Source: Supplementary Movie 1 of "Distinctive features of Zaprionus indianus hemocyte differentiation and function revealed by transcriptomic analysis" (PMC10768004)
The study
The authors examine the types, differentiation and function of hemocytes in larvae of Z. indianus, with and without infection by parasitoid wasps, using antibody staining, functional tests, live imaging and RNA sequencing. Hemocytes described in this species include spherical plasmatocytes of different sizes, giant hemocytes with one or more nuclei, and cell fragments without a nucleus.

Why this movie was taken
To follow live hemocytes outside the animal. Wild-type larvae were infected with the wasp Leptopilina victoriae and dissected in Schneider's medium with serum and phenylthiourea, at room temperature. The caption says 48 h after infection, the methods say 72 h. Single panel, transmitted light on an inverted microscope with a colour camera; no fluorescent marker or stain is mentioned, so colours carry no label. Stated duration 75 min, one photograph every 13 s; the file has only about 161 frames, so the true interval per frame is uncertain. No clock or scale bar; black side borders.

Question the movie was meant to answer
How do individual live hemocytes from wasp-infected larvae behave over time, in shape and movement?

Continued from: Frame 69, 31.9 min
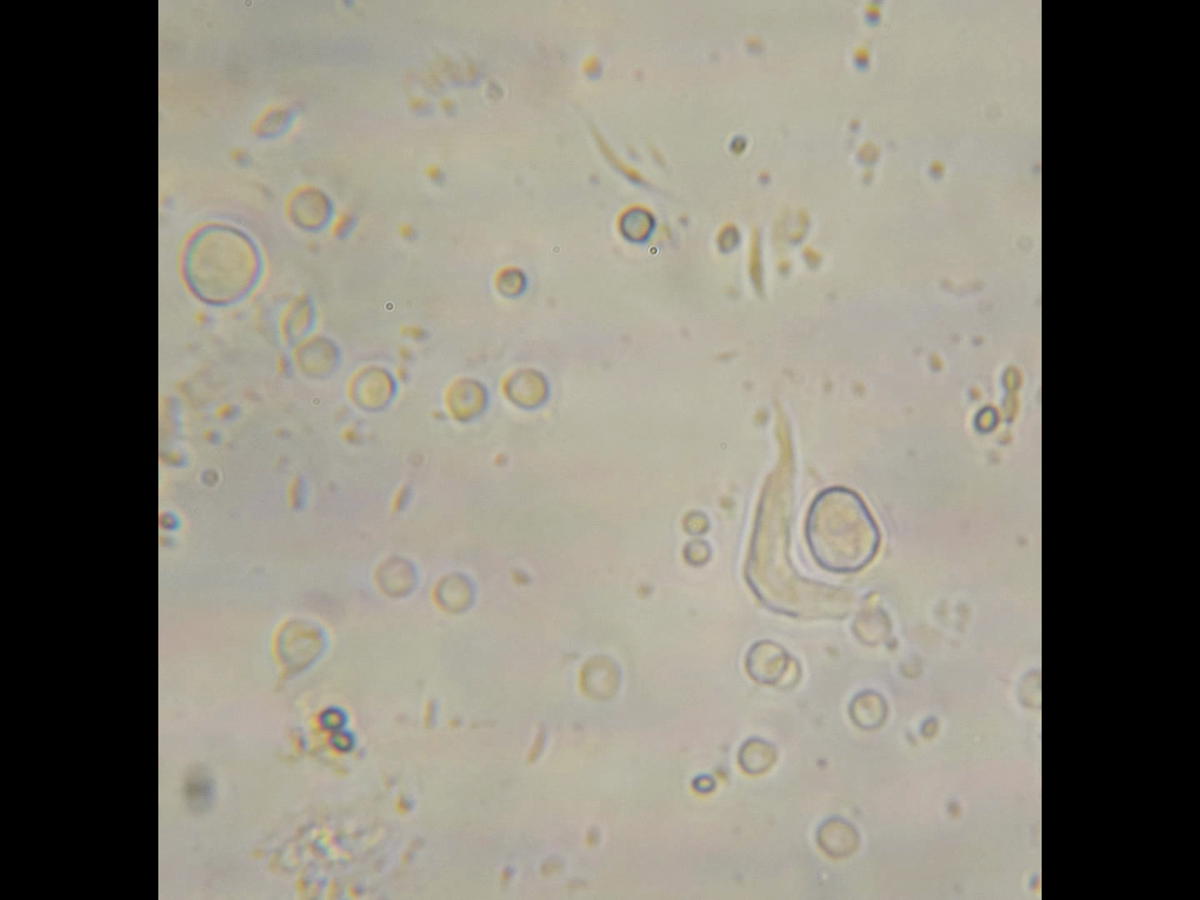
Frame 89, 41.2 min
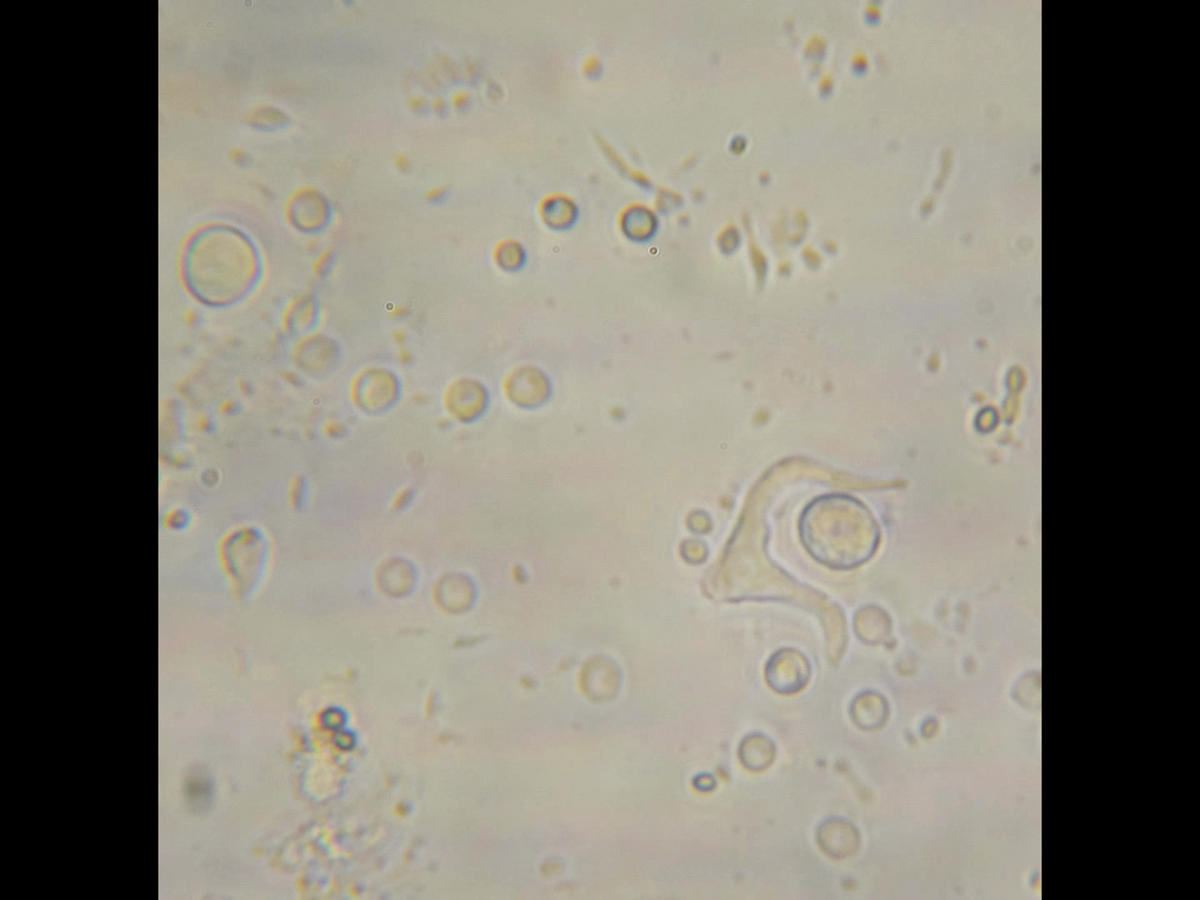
The granular giant hemocyte wraps about two thirds of the way around its smoother neighbour, then starts to open again. From 33 min its upper process bends over the top of that cell, while the thick lower arm stays beneath it. By 38-39.8 min the upper arm arches toward the far side, but the lower one has turned away, dipping between the round cell and the stacked pair. By 41.2 min the upper arm has straightened into a thin process pointing past the neighbour, and the cell's outer bend is drawn into a third corner near the two small separate cells.

Probably several protrusions extend and grip independently, with contraction shaping the body between them. The curvature suggests guidance by the neighbour, but a clear gap and a far side left open, about a third of the neighbour's circumference, persist, so this looks more like transient probing than engulfment, encapsulation or fusion. The smoother giant simply becomes rounder.

The teardrop-shaped hemocyte advances, then slows after about 36.6 min, its taper still trailing. Nearby round cells stay put, favouring polarized crawling over flow, though a tethered drift remains possible.

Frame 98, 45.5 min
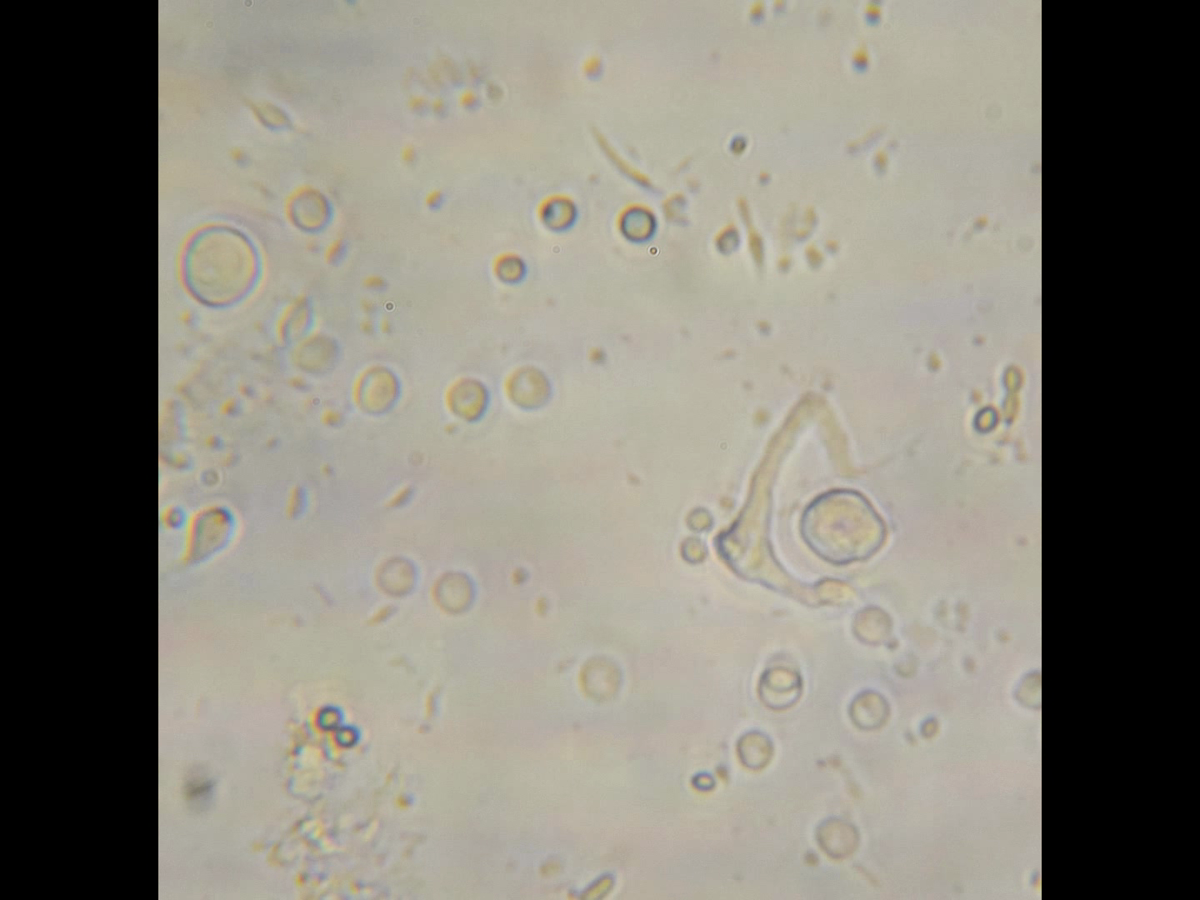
The granular giant hemocyte switches from a three-cornered stretch to partial retraction. By 42.2 min its lower arm has swung back up and reached the adjacent round cell, which it touches or overlaps until 44.1 min, while its outer corner sharpens to a point against the small cells. By 45.0 min the lower arm has let go and shortened into a blunt, thickened end, and the corner then rounds up into a dark bulge. Probably these attachments failed under actomyosin tension and cytoplasm recoiled into the ends. The contacted cells barely move, so any bonds were weak.

The upper arm instead folds into a hairpin down over the smoother giant, with a fine thread beyond its tip, perhaps a filopodium or retraction fibre. That giant turns more angular, but a gap remains along most of the inner curve, so engulfment and fusion remain unsupported.

The teardrop hemocyte moves on while its taper swings sideways and its tip shifts position. This weakens the fixed-tether idea, but leaves crawling and drift with rotation possible.

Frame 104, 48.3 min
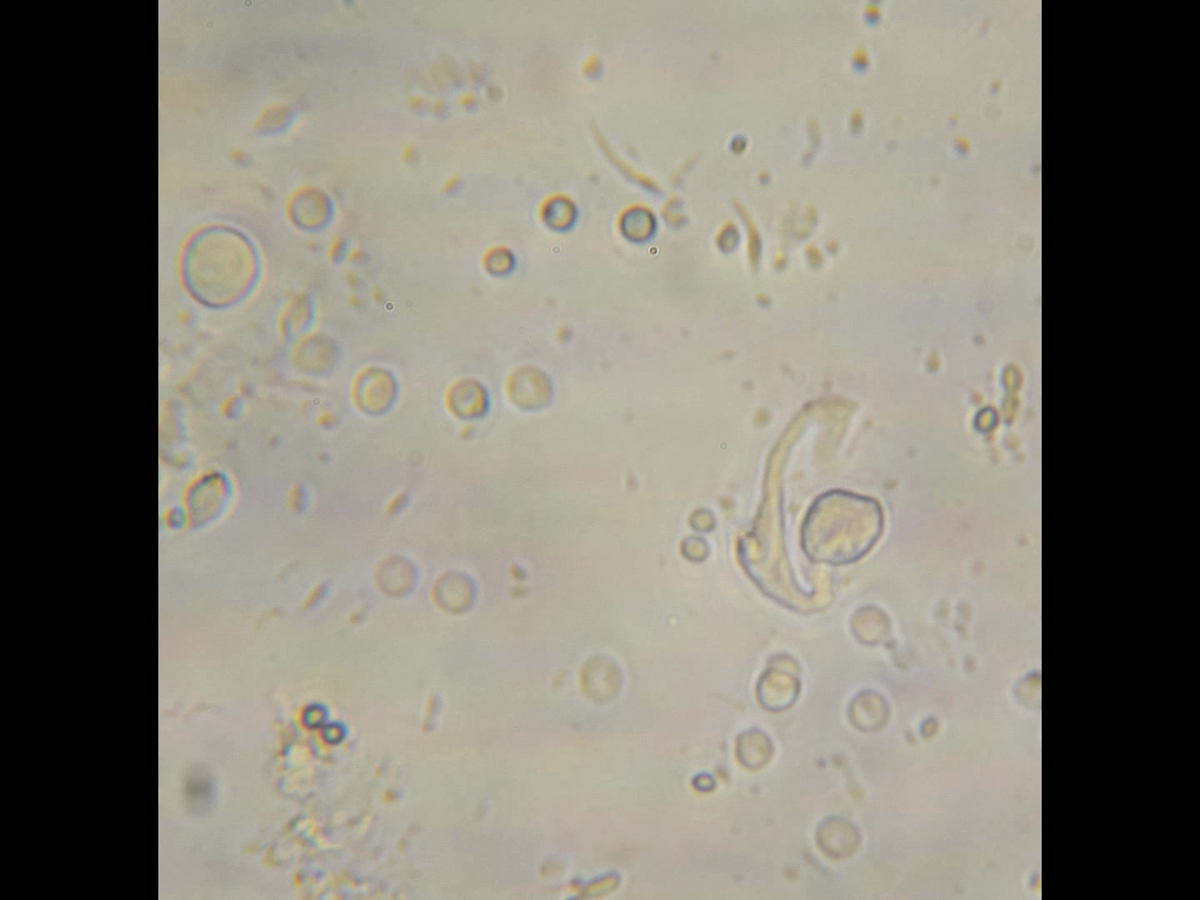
The granular giant hemocyte closes on its smoother neighbour from both ends, then partly withdraws. By 46.4 min its blunt lower arm has curled up to that cell's underside, while the folded upper arm reaches down to its top. Both may touch or overlap it, although transmitted light cannot show whether they adhere. The outer bulge meanwhile pulls away from the two small cells, which stay put, and the body draws closer to the smoother giant. Contraction of the outer edge, with the arms holding on, would explain this inward shift.

By 48.3 min the upper fold has shortened into a broad, pale flap clear of the neighbour, whereas the lower arm thins beneath it. The smoother giant becomes more angular, perhaps through contact or its own cortical tension, but keeps its outline. A narrow gap and open far side still argue against engulfment or fusion.

The teardrop hemocyte draws in its taper and becomes compact while still advancing. That resembles rear retraction during crawling, although turning during drift remains possible.

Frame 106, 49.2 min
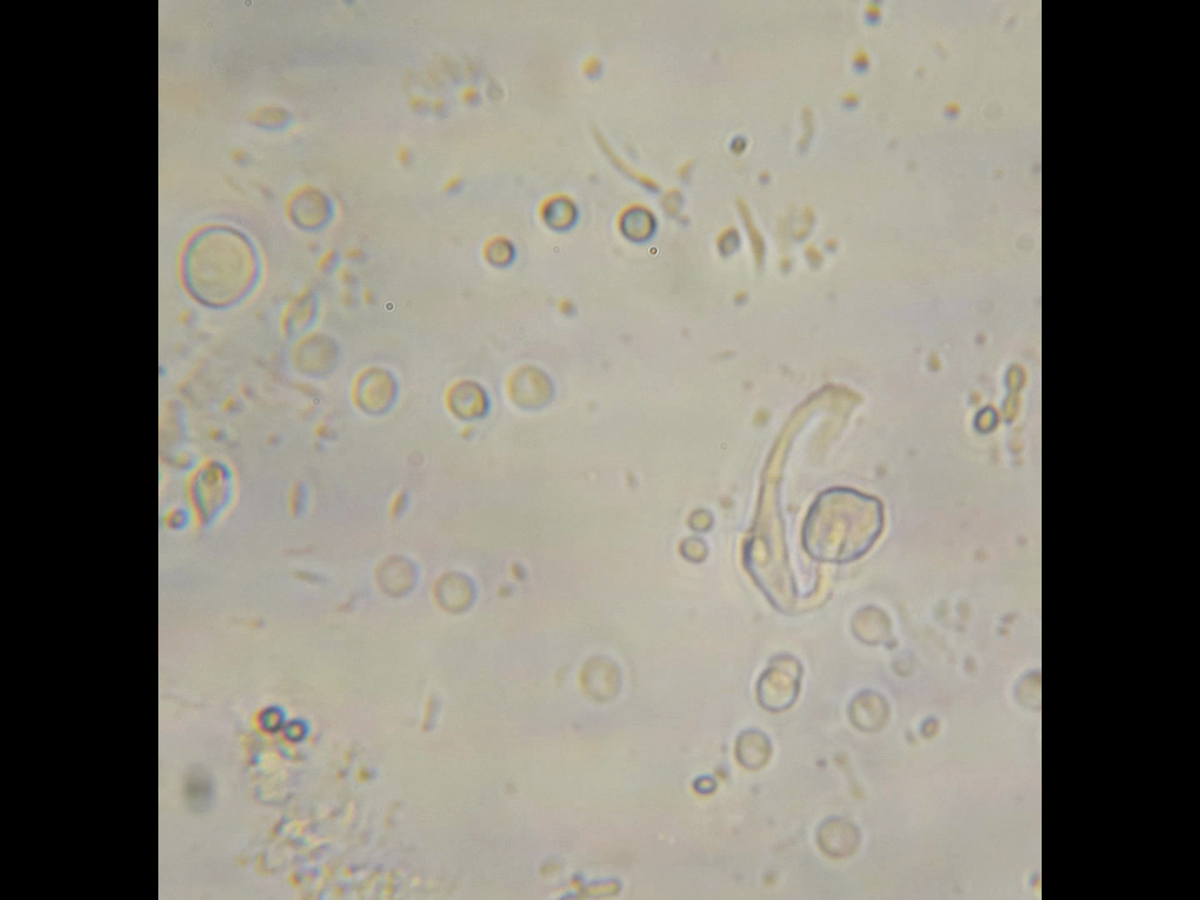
The granular giant hemocyte tightens its lower bend while stretching its upper arm. The outer bulge flattens and draws a little further from the two small cells, the hairpin beneath the smoother giant narrows, and the top of the arch rises slightly with its pale flap still hanging inside. Probably contraction along the outer edge squeezes cytoplasm along the cell while the upper end keeps extending. The smoother giant barely changes, and most of the gap persists, so there is still no sign of engulfment or fusion.

The teardrop hemocyte regains a taper by 48.8 min, now beside a small dark-rimmed round body, and its broad end slides over a fixed speck. The speck shows through the cell like an inclusion, but it has stayed at this spot since the first frame, so it is neither a nucleus nor an ingested particle; instead it shows that the front edge has really moved forward. The quick return of the taper weakens my earlier rear-retraction reading and favours rotation.

The dark doublet slides steadily with its granular material while nearby round cells stay put, consistent with local passive drift.

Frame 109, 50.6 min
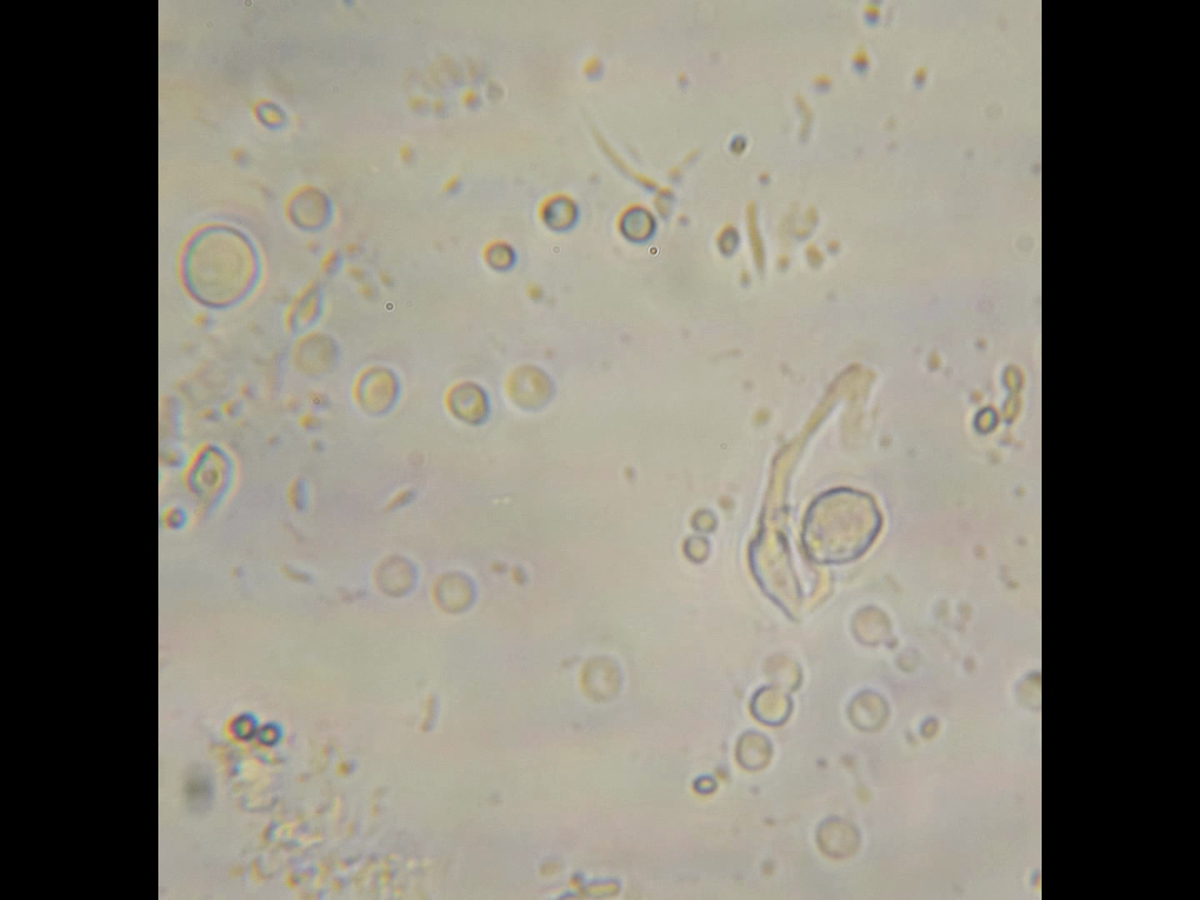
The granular giant hemocyte pulls out along its length while sharpening its lower bend. Its upper arm rises further past the smoother giant and straightens, developing a kink partway along, and the lower end changes from a rounded hairpin to a pointed V whose returning limb still lies beneath that neighbour. Probably the upper end is extending and holding while contraction along the outer edge tightens the bend; the body edges further from the two small cells. The gap to the smoother giant narrows at the body but opens above it. That giant becomes rounder, with its outline intact, so there is still no evidence of fusion.

The stacked pair slides almost fully apart, mostly by 49.7 min, leaving two complete outlines barely overlapping. Engulfment or completed fusion is now very unlikely.

The teardrop hemocyte becomes lozenge-shaped as its front edge advances well past the fixed speck, which now shows through the middle of the cell, and its tail is drawn up behind. The cell therefore truly moves forward while changing outline, as in crawling, although drift combined with turning would look similar. The dark doublet drifts on in uneven steps.

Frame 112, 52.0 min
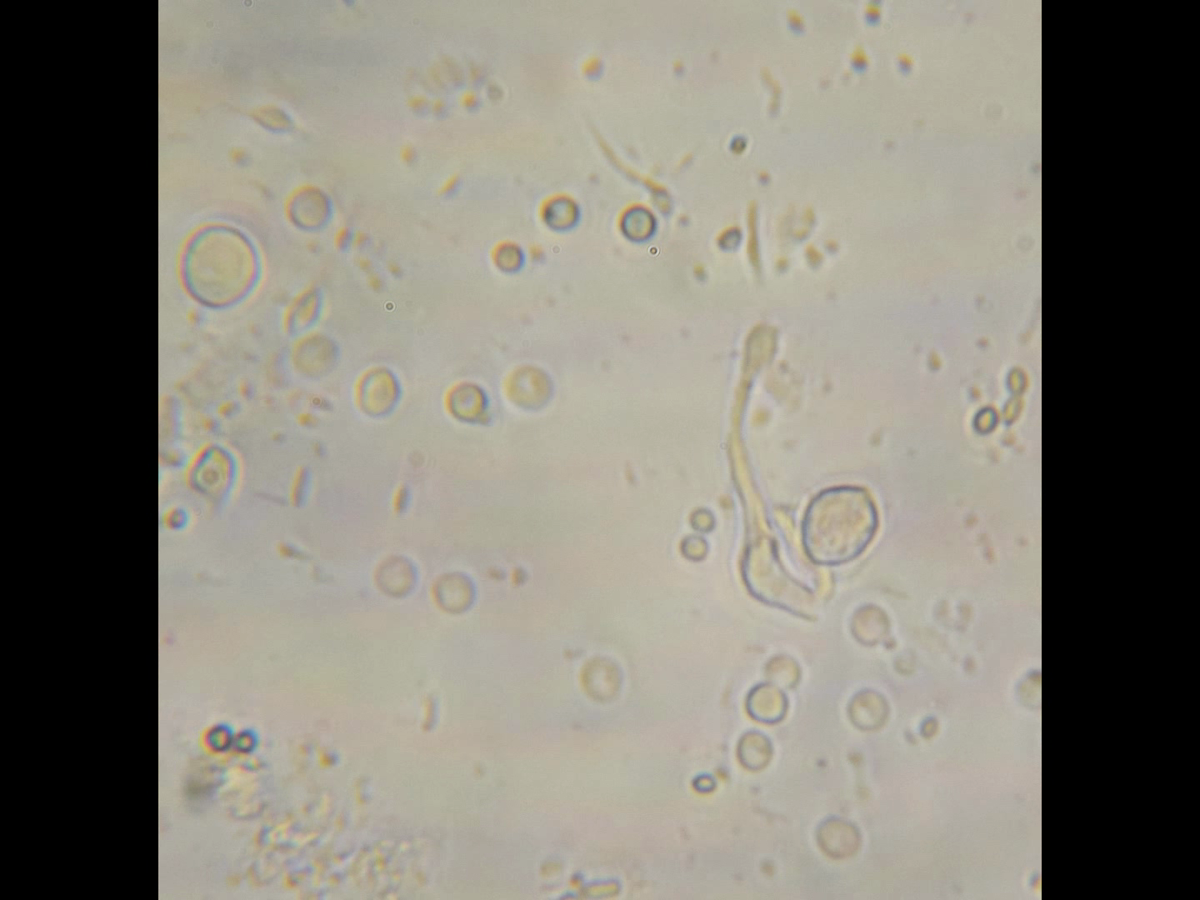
The granular giant hemocyte releases its curl around the smoother neighbour and swings its upper arm outward. The arm sweeps steadily away from that cell, straightening at its kink, and ends in a club-shaped tip with the pale flap now only a faint trace beside it. The tip moved so freely that my earlier idea of an upper end "extending and holding" looks wrong; it was probably unattached. Contraction along the outer edge could pull the arm over while cytoplasm flows into the club, although slow flow could help move a loose arm.

The lower V opens into a broad, slanting base drawn to a point, with its returning limb still under the neighbour. The body bulges slightly back toward the two small cells. The smoother giant keeps its intact, angular outline, so this again fits transient probing, not engulfment or fusion.

The teardrop hemocyte hardly advances. A small oval body becomes a spindle with fine threads at both ends, perhaps filopodia-like extensions, though turning could reveal them.

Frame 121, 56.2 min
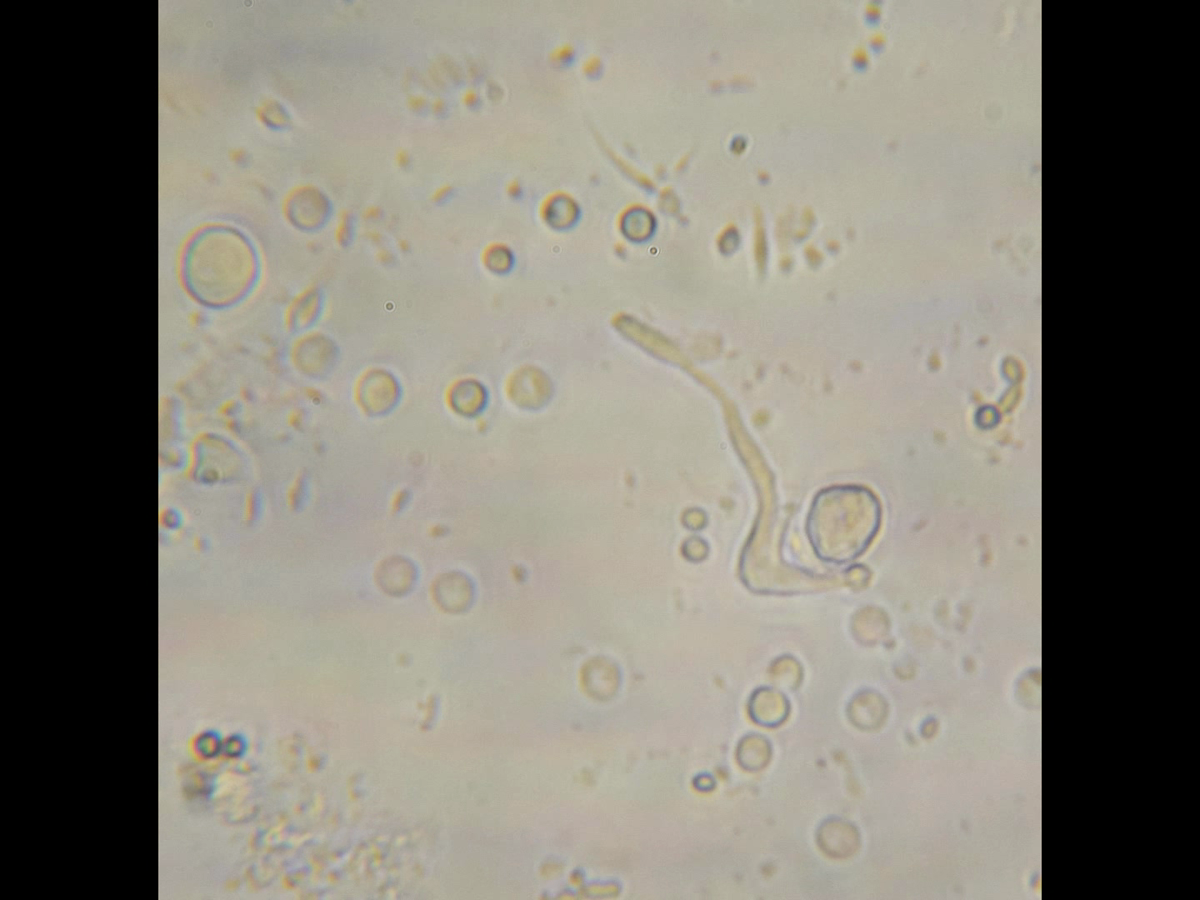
The granular giant hemocyte unfolds into a long L, extending its upper arm while its lower hairpin gives way. The arm lengthens by roughly a third as it swings away from the smoother giant in bursts, mainly at 53.4-54.4 and 55.3-56.2 min, and its club draws out into a rod. Cytoplasm probably flows into the arm as its cortex reshapes; the free sweep again suggests an unattached tip.

The returning limb still lies under the smoother giant at 53.4 min. By 54.4 the lower end carries a small round knob instead, perhaps the limb shortened or seen nearly end-on. It blends into a blunt tip at 55.3, then looks round again, so it could be a bleb or recoiled cytoplasm; no fragment has detached. Pale material remains in the gap, but the smoother giant keeps its outline.

The teardrop hemocyte loses its taper and becomes broad and blunt. Its rear edge draws up to the fixed speck while its front edges only slightly ahead, so the cell shortens along its former axis, through tail retraction, spreading or turning. The small spindle loses its threads within minutes, which fits turning or retraction.

